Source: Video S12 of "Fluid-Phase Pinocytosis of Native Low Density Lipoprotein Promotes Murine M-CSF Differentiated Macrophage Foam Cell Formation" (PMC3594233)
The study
The authors grow macrophages from mouse bone marrow with the growth factor M-CSF and study how they take up native low-density lipoprotein (LDL). They use drugs and mutant mice to test which molecules are involved in uptake and in macropinocytosis, in which membrane ruffles fuse with the plasma membrane to form large fluid-filled vacuoles (macropinosomes).

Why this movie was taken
It belongs to a drug series (vehicle, dynasore, bafilomycin A1, NSC23766, nocodazole, Y-27632). The file order points to 100 µM NSC23766, an inhibitor of the small GTPase Rac1; nothing in the frames confirms this. Wild-type macrophages were pretreated with drug for 30 min without serum or M-CSF, then given fresh serum-free medium with M-CSF (50 ng/ml) plus drug and filmed during this treatment. Single panel, phase contrast, 20X objective, 37°C, no fluorescent marker. Images were taken every 10 s for 30 min (180 images; the file repeats frames). No clock or scale bar.

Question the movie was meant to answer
What do membrane ruffling and macropinosome formation look like in M-CSF-treated macrophages in the presence of the Rac1 inhibitor?

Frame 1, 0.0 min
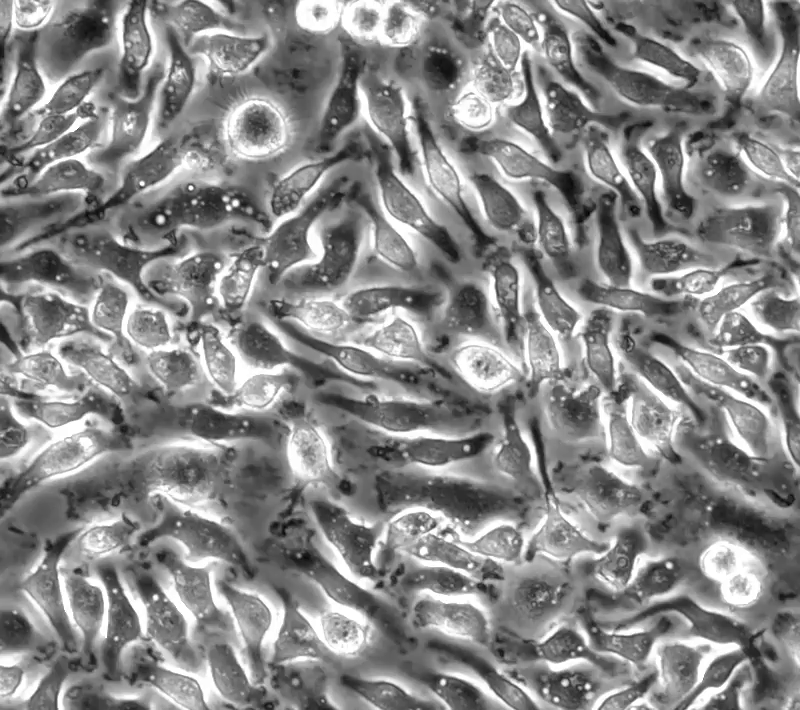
These are mouse bone-marrow macrophages, packed almost to confluence, cells that sample their surroundings by drinking them. M-CSF binds its receptor, a tyrosine kinase, and signals through PI3-kinase and Rho-family GTPases such as Rac to drive actin assembly beneath the membrane. Sheets of membrane rise as ruffles, and some fold back, fuse and seal off fluid as macropinosomes, which then move inward, shrink and mature toward lysosomes. Native LDL can enter with that fluid, without needing a receptor. The movie's legend names the drug as 100 µM NSC23766, so the test is whether ruffling and vacuole formation persist when activation of Rac1 is inhibited.

At the start, most cells are attached and polarized, many spindle-shaped with drawn-out tails, others broadly spread. The population has therefore kept its adhesion and shape after pretreatment, apart from a few rounded, refractile cells that are probably loosely attached, dividing or dying. Dark, curled folds at cell ends and margins look like ruffles, though retracting edges could look similar. Some cells hold small, round, phase-bright bodies, which may be macropinosomes or lipid droplets, but large vacuoles are not abundant. A single frame cannot show whether the folds are active or whether any vesicle is newly formed.

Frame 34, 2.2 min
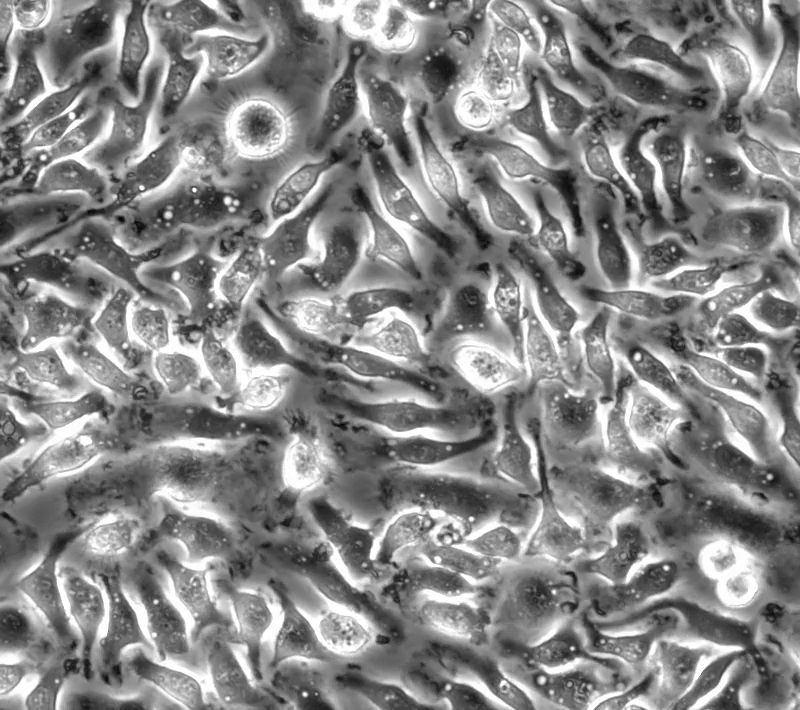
The macrophages are ruffling actively: dark, curled folds at cell ends and margins rise, change shape and disappear within about 20 to 40 seconds while most cell bodies barely move. This turnover settles the earlier doubt, since retracting edges would not keep re-forming in place, and it fits rapid actin assembly and disassembly under the membrane. Ruffles also flicker across the upper surface of the broad, flat cell. Beside it, one fold curls into a ring for under a minute and then loosens, and a neighbouring bright cell builds a comb of folds at one end. One small cell nearby draws in and rounds up.

Folding is not yet drinking, because no ring can yet be followed into a sealed, inward-moving vacuole. Under NSC23766 the actin machinery is clearly not shut down: short-lived folds cover about 2% of this field at any moment, within the range of the study's vehicle movies and about four times the level when the M-CSF receptor is blocked. Rac activators the drug spares, or incomplete block, could explain that.

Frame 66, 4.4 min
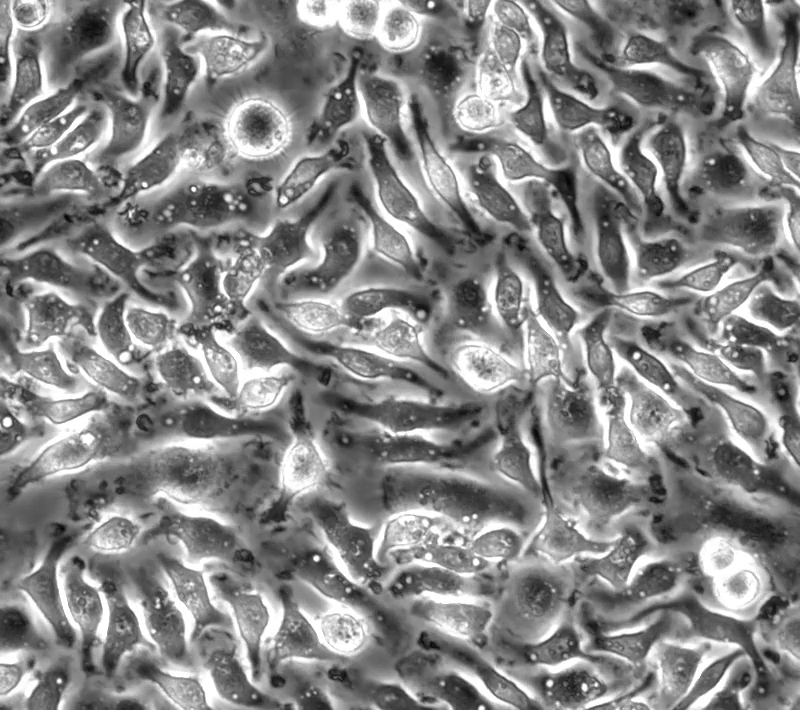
The macrophages keep ruffling at much the same pace, and some now complete the step from fold to vesicle. In the long, dark cell above the broad flat one, folds near its end give way to a round, dark-rimmed body with a bright centre by about 2.9 min. The body keeps its shape and travels steadily toward the cell body, about three of its own diameters by 4.4 min, while the folds behind it come and go. Persistence plus inward travel is what a sealed macropinosome should show and an open cup should not, although phase contrast cannot show the fusion itself.

Nearby, in a group of small polygonal cells, a tangle of folds with a pale centre churns from about 2.4 min and leaves a large, bright, round body by about 3.9 min that persists to 4.4 min. Other rings fail: one in a slender cell lasts from about 2.6 to 3.0 min and is gone by 3.3 min. One bright body in a spindle-shaped cell barely changes over two minutes, which suggests a lipid droplet or older vesicle.

The bright cell that carried a comb of folds gathers that end into a single tapered process, probably as local actin assembly shifts from many small sheets to one protrusion. Probable closure therefore occurs within minutes of filming under NSC23766.

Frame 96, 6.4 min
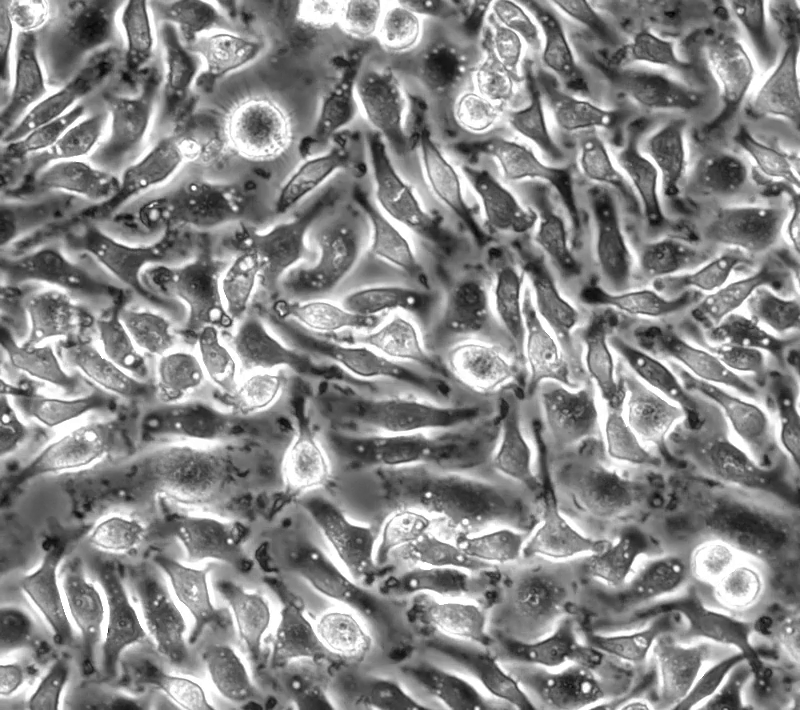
The macrophages are carrying folds through to vesicles, and two new vesicles appear to fuse. Where several cells meet, small bright bodies already sit among a churning knot of ruffles at 4.4 min. Two of them lie side by side from about 4.6 to 4.9 min, touch by 5.1 min and are replaced by a single larger sphere by 5.3 min, with about the summed area or slightly more. Homotypic fusion of young macropinosomes is the simplest reading, since vesicles, not open cups, can merge and round up. The sphere then keeps its size to 6.4 min while ruffles beside it continue to curl, so no shrinkage has begun.

A second bright body appears among folds beside the vesicle-rich broad cell and is still wrapped by a dark curl, perhaps a cup caught closing. At the tip of a spindle-shaped cell, a dark-rimmed ring forms by 5.4 min, stays smooth for nearly a minute and starts to deform by 6.4 min. It may have sealed, but phase contrast cannot show membrane fusion, and it has not moved inward.

Probable macropinosome formation therefore persists under NSC23766 in several cells.

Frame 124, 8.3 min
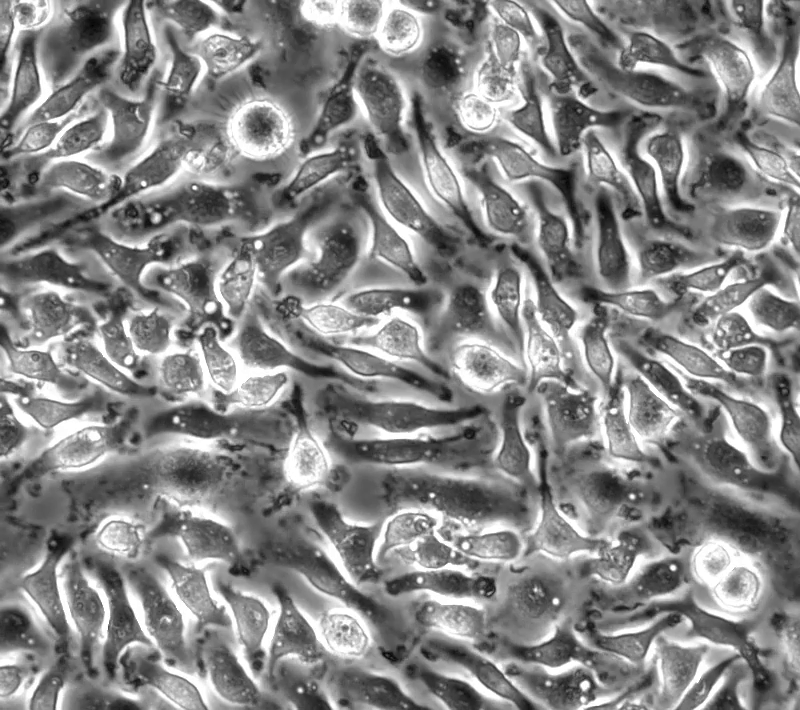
The macrophages continue to ruffle, and one fold seen earlier now looks more like a completed vesicle. Beside the vesicle-rich broad cell, the dark curl has dispersed, leaving a round phase-bright body that persists through 8.3 min. That is what a cup closing around fluid should leave, though fusion itself is invisible here. The fused body where several cells meet also survives, at nearly its original size, while small ruffles gather beside it again. It has drifted by about one of its own diameters into the cell that holds it. The spindle-cell tip ring, which I suggested might have sealed, alternates between ring and crumpled folds, so it was more likely an open fold that kept reshaping.

Elsewhere, a hooked cell bends its broad end over and sends up curled folds at its tail that collapse within about a minute. A vesicle-filled macrophage draws in its margins and becomes more compact and phase-bright, probably by actomyosin contraction or loosened adhesion, and shows a large, round vacuole at its ruffling end. Ruffle assembly shows no progressive decline under NSC23766, and probable macropinosomes persist.

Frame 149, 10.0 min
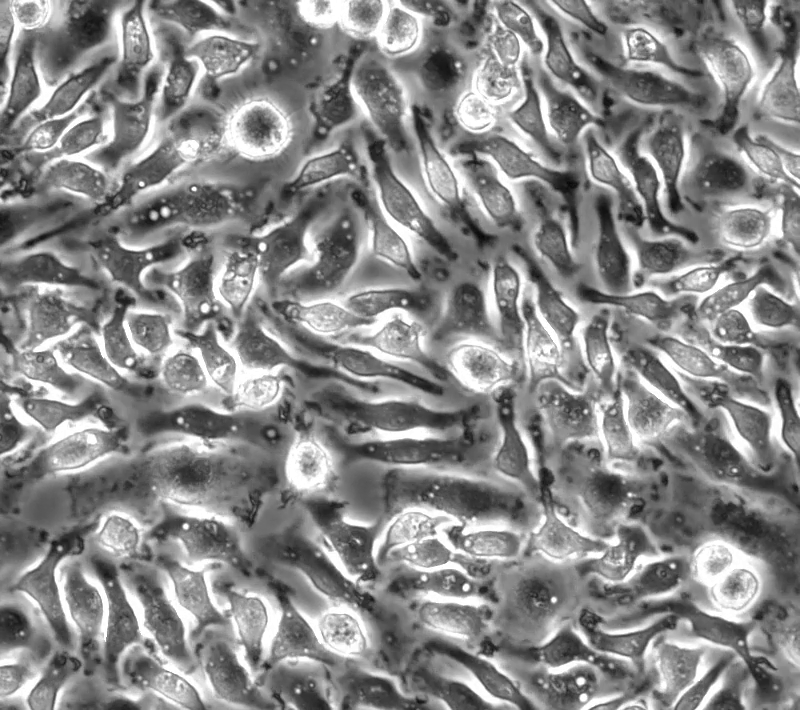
The macrophages keep turning ruffles into vacuoles. In the elongated cell below the large rounded one, one bright body is already present at 8.3 min. Dark folds crowd the cytoplasm beside it, encircle a second pale body by about 8.6 min and shrink away by 9.4 min, leaving two bright bodies side by side through 10.0 min. Only the second is newly formed, and its order of fold, ring and bare vesicle fits closure around fluid.

At the tip of the long, dark cell beside the bright comb-bearing one, a faint ring at about 8.6 min becomes a dark-rimmed body with a bright centre by 9.0 min and moves toward the cell body, more than one diameter by 10.0 min. That inward travel favours a sealed macropinosome. Where several cells meet, the fused body now begins to shrink, losing roughly a third of its area after about 9 min. In macrophages such shrinkage follows sodium and chloride exit with water (PMC9203271).

Not every fold completes: a curl on a flat, dark cell appears near 9.2 min and is gone by 9.4 min. The hooked cell straightens, while a broad cell at the edge of the field rounds up, through contraction, reduced adhesion or possibly entry into mitosis. Closure evidently continues after nearly 10 min under NSC23766.

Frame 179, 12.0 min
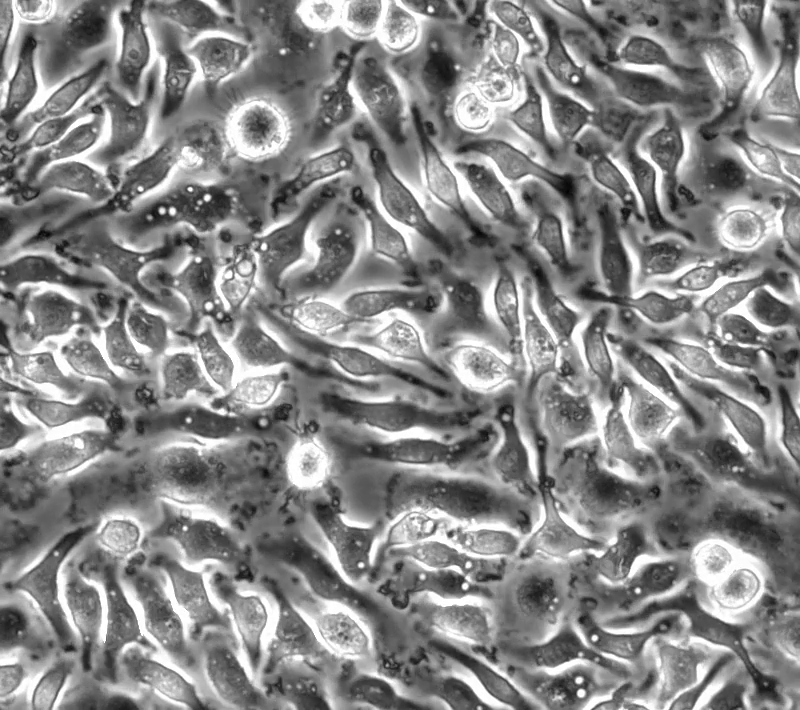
The macrophages continue to ruffle while vacuoles made earlier move and mature. The dark-rimmed body at the tip of the long, dark cell travels further toward the cell body, about one more diameter by 12.0 min, and stays round while folds nearby churn. This separates it clearly from a reshaping cup. The vesicle-filled cell still holds the large vacuole it showed before 9 min; folds build and collapse over its ruffling end without changing the vacuole's outline, which again favours a sealed compartment.

In the elongated cell below the large rounded one, the earlier pair of bright bodies survives and looks smaller. Folds write across its surface to about 11.3 min, and further bright bodies stand out there by 11.5 min as the folds subside, probably more fluid uptake, though older vesicles may have been uncovered. The body where several cells meet remains reduced.

Two compact, bright cells lengthen and flatten again, so rounding here can reverse, as expected from changing contraction and adhesion. Under NSC23766 the remaining actin activity still supports closure, inward transport and maturation.

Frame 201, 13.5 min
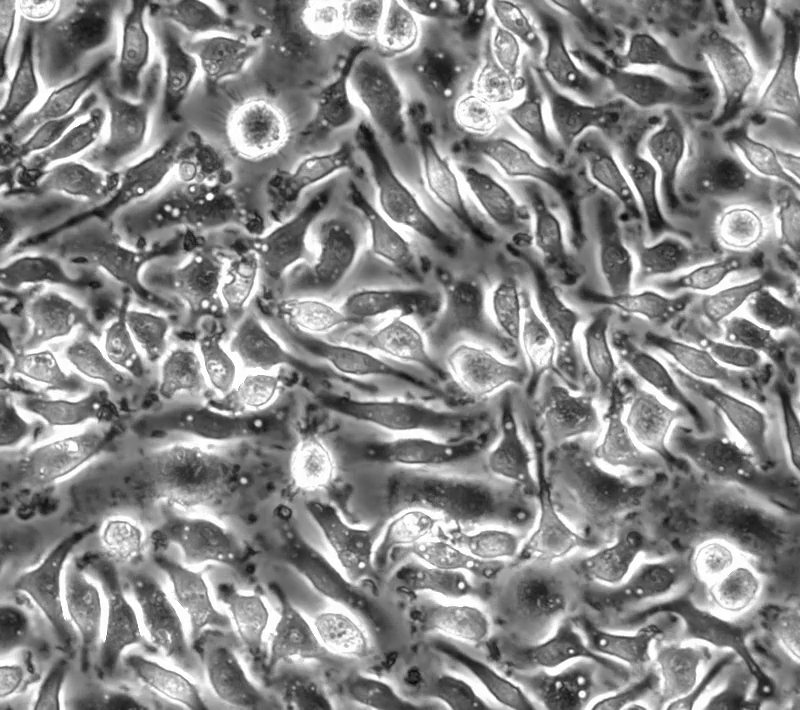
The macrophages go on ruffling, and many of these ruffles collapse without at once leaving a vesicle. Where the ends of two parallel, elongated cells approach a spindle-shaped neighbour, folds gather into a tight, curled knot by about 12.5 min, loosen after 13.0 min and dwindle by 13.5 min, with no clear new vacuole there yet. The large folds on the elongated cell beside the flat, round one likewise break into small curls. Local actin assembly probably dies away before the membrane can seal. In the lower parallel cell, however, two small bright bodies lie side by side at 13.3 min and are one larger body at 13.5 min, another probable fusion of vesicles.

In the small, refractile cell just below the large rounded one, a round outline holds from about 12.8 to 13.5 min. It is about twice as wide as the largest bright bodies, so it could be a large vacuole or the cell's own nucleus rather than a new cup.

The bright, tapered cell near the centre spreads and loses refractility while a slender neighbour brightens, so contraction and adhesion still vary cell by cell. Cups also fail without drug, so inefficient closure cannot simply be blamed on NSC23766.

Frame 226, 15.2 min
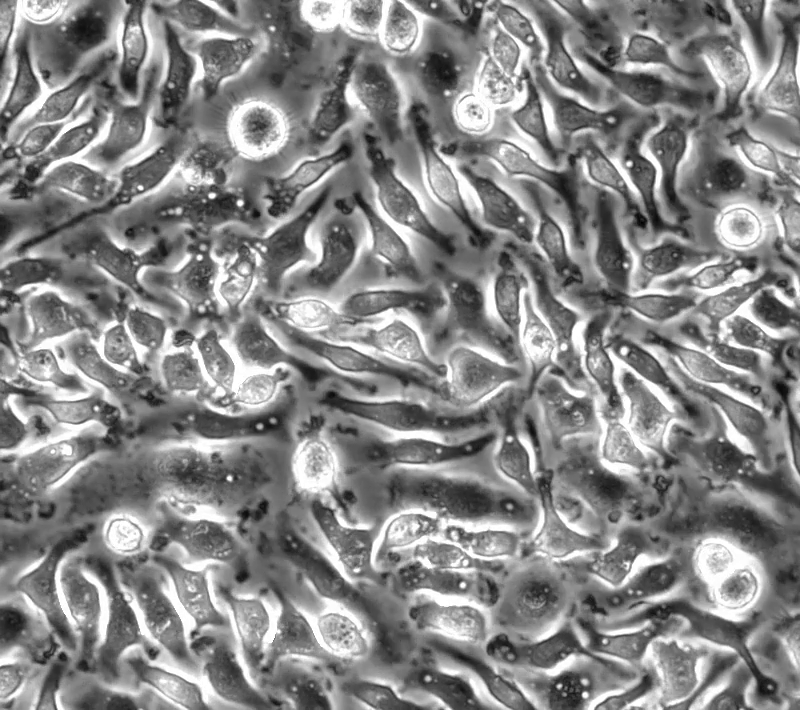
The macrophages keep ruffling halfway through filming, and vesicles made at the ruffles are merging. In the elongated cell below the large rounded one, a ring of folds at one end collapses at about 14.2 min. Two bright bodies just behind it draw together and become a single larger sphere by 14.5 min, which persists to 15.2 min, so new macropinosomes probably fused there. In the lower of the two parallel cells, a bright body stands by about 13.8 min where the curled knot had been, so that burst may have sealed some fluid after all.

Other folds clearly fail. On the bright, tapered cell near the centre, membrane gathers at the margin by about 14.0 min, stands as a crumpled knot until about 14.6 min, then flattens. The cell is left broader, darker and smooth-edged with no clear new vacuole, so this actin burst probably contributed to spreading or simply collapsed. The round outline in the small refractile cell becomes hazy as that cell brightens but stays in place.

Lower down, a long, thin process shortens to a knobbed tip, probably through loss of adhesion and contraction. Ruffling and closure both outlast any block by NSC23766, although closure remains inconsistent.

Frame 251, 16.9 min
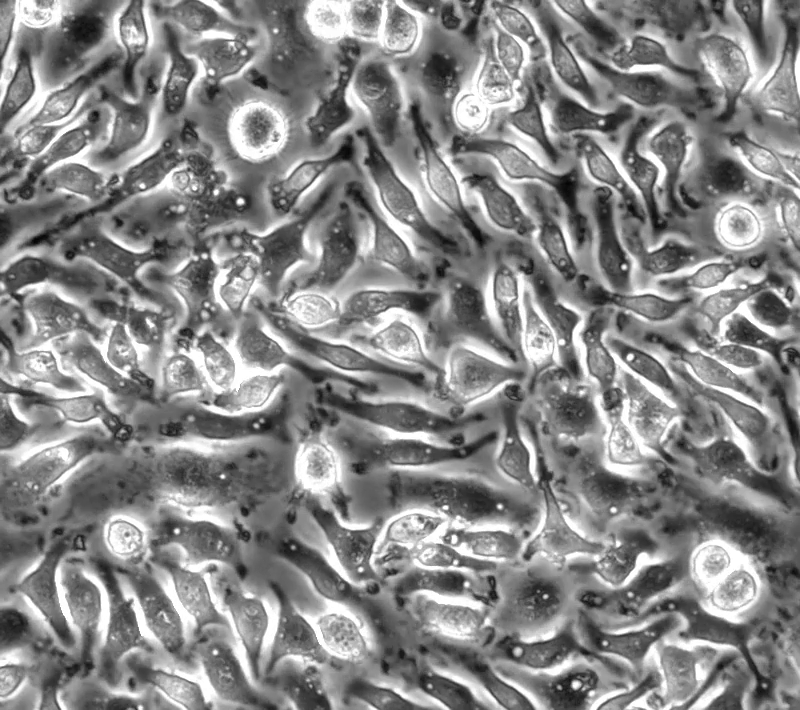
The macrophages keep throwing up folds, and several now curl into rings, although many of these probably stay open cups. Beside the large rounded cell, a hooked fold appears by 16.0 min, looks nearly closed at 16.6 min and is crumpled again by 16.9 min. A C-shaped fold below the long, dark process follows a similar course, tightening into a ring and then a compact knot. Actin can evidently still bend membrane around fluid, but a ring lasting under half a minute is no proof of sealing.

A spindle-shaped neighbour of the large rounded cell does better. Folds at its vesicle-filled end close around a bright centre by about 15.5 min, are drawn into an angular loop near 16.2 min and leave a round bright body at 16.9 min, a probable macropinosome.

In the small refractile cell just below the large rounded one, two round outlines stand side by side at 16.9 min. Both were already in place before 13.5 min, so they sharpened rather than formed; they are older vacuoles or, for the larger, possibly the nucleus.

Elsewhere, a cell right of centre flattens and darkens, probably through renewed adhesion and spreading. Under NSC23766, ruffling is still not abolished.

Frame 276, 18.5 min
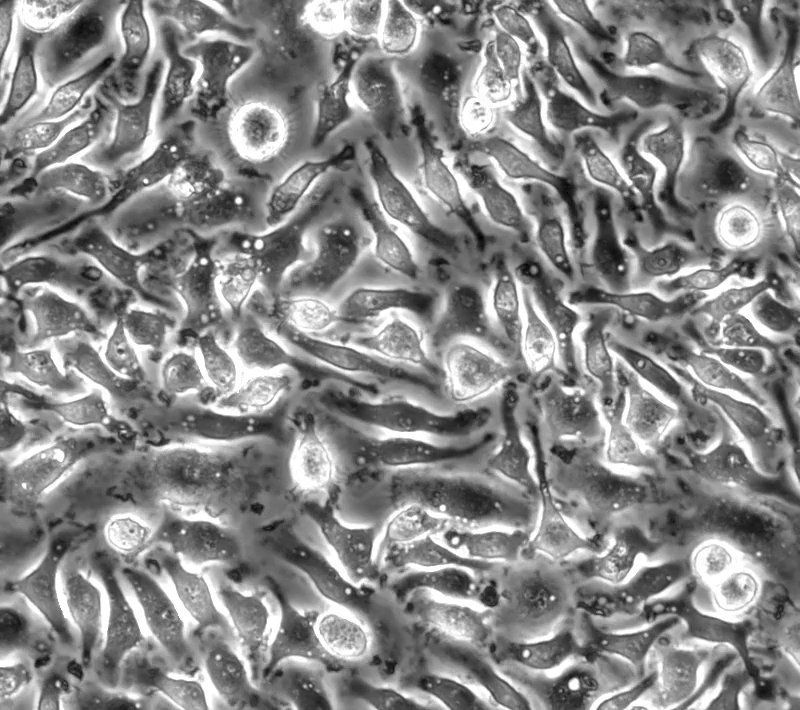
The macrophages keep converting some ruffles into likely vacuoles while most folds fail. In the dark cell bordering the elongated, vesicle-rich one, folds crowd the shared edge at 16.9 min around one pale body. By about 17.5 min two bright, round bodies lie side by side there, and they stay sharp to 18.5 min while the folds subside. Their lasting after the folds favours sealed macropinosomes, though one probably began before this interval. The large sphere that formed by fusion in the vesicle-rich cell also persists.

Beside the pair of bright cells right of centre, by contrast, a hooked fold rises by 17.1 min, tightens into a dark knot by 17.7 min and is gone by 18.3 min without a clear vacuole, so its actin probably disassembled before closure. The small refractile cell with two round outlines draws up and becomes a bright, granular cluster from about 17.4 min. Its outlines are probably hidden by the cell rounding rather than lost, since they had lasted for minutes.

The triangular cell near the centre draws in and brightens, probably by contraction. Neither ruffling nor probable closure has been abolished by NSC23766.

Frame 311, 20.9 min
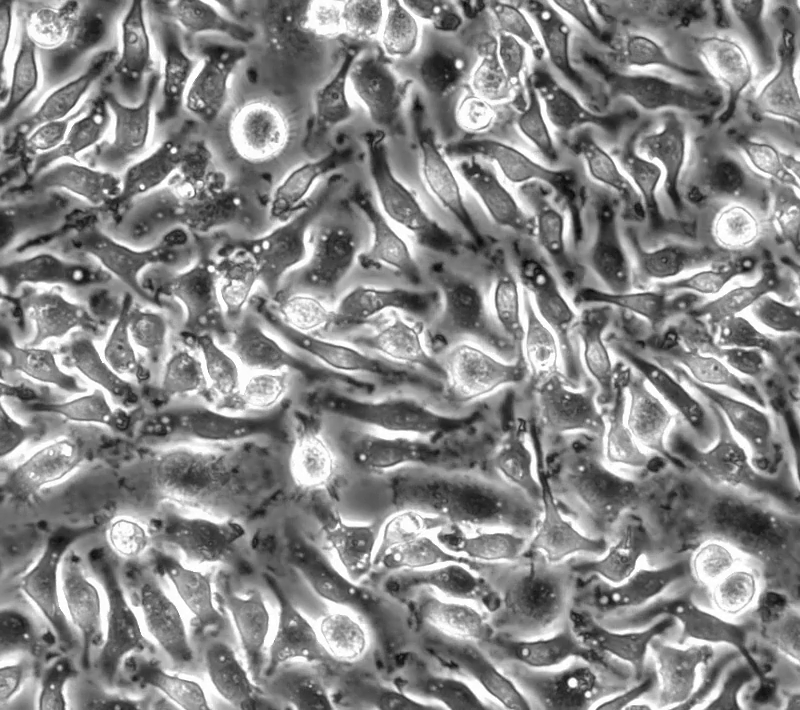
The macrophages keep renewing ruffles at sites where earlier ones failed, and one cell shows macropinosome formation almost step by step. In a dark cell near the left edge, curled folds close into a dark ring by about 18.5 min. The ring fills with a bright centre by 19.6 min and becomes a smooth, strongly phase-bright body that moves toward the cell body, about one diameter by 20.9 min. Fold, ring, vesicle and inward travel at one site make a sealed macropinosome much likelier than an old vesicle coming into focus.

On the flat cell beside the long, thin process, a dark knot fades by 19.3 min; another fold rises there by 20.1 min and breaks into curls by 20.9 min, so a collapsed fold does not exhaust the local actin machinery. Ruffles also spread over the broad cell near the paired rounded cells, probably as fresh actin assembly across its upper surface. By contrast, a dark-rimmed bright body left of the triangular-based cell becomes covered by crumpled folds after about 20 min and is lost from view.

The tapered end of the lower parallel cell gives way to a broad, ruffling sheet, probably renewed actin-driven spreading. Both ruffle initiation and probable closure survive NSC23766.

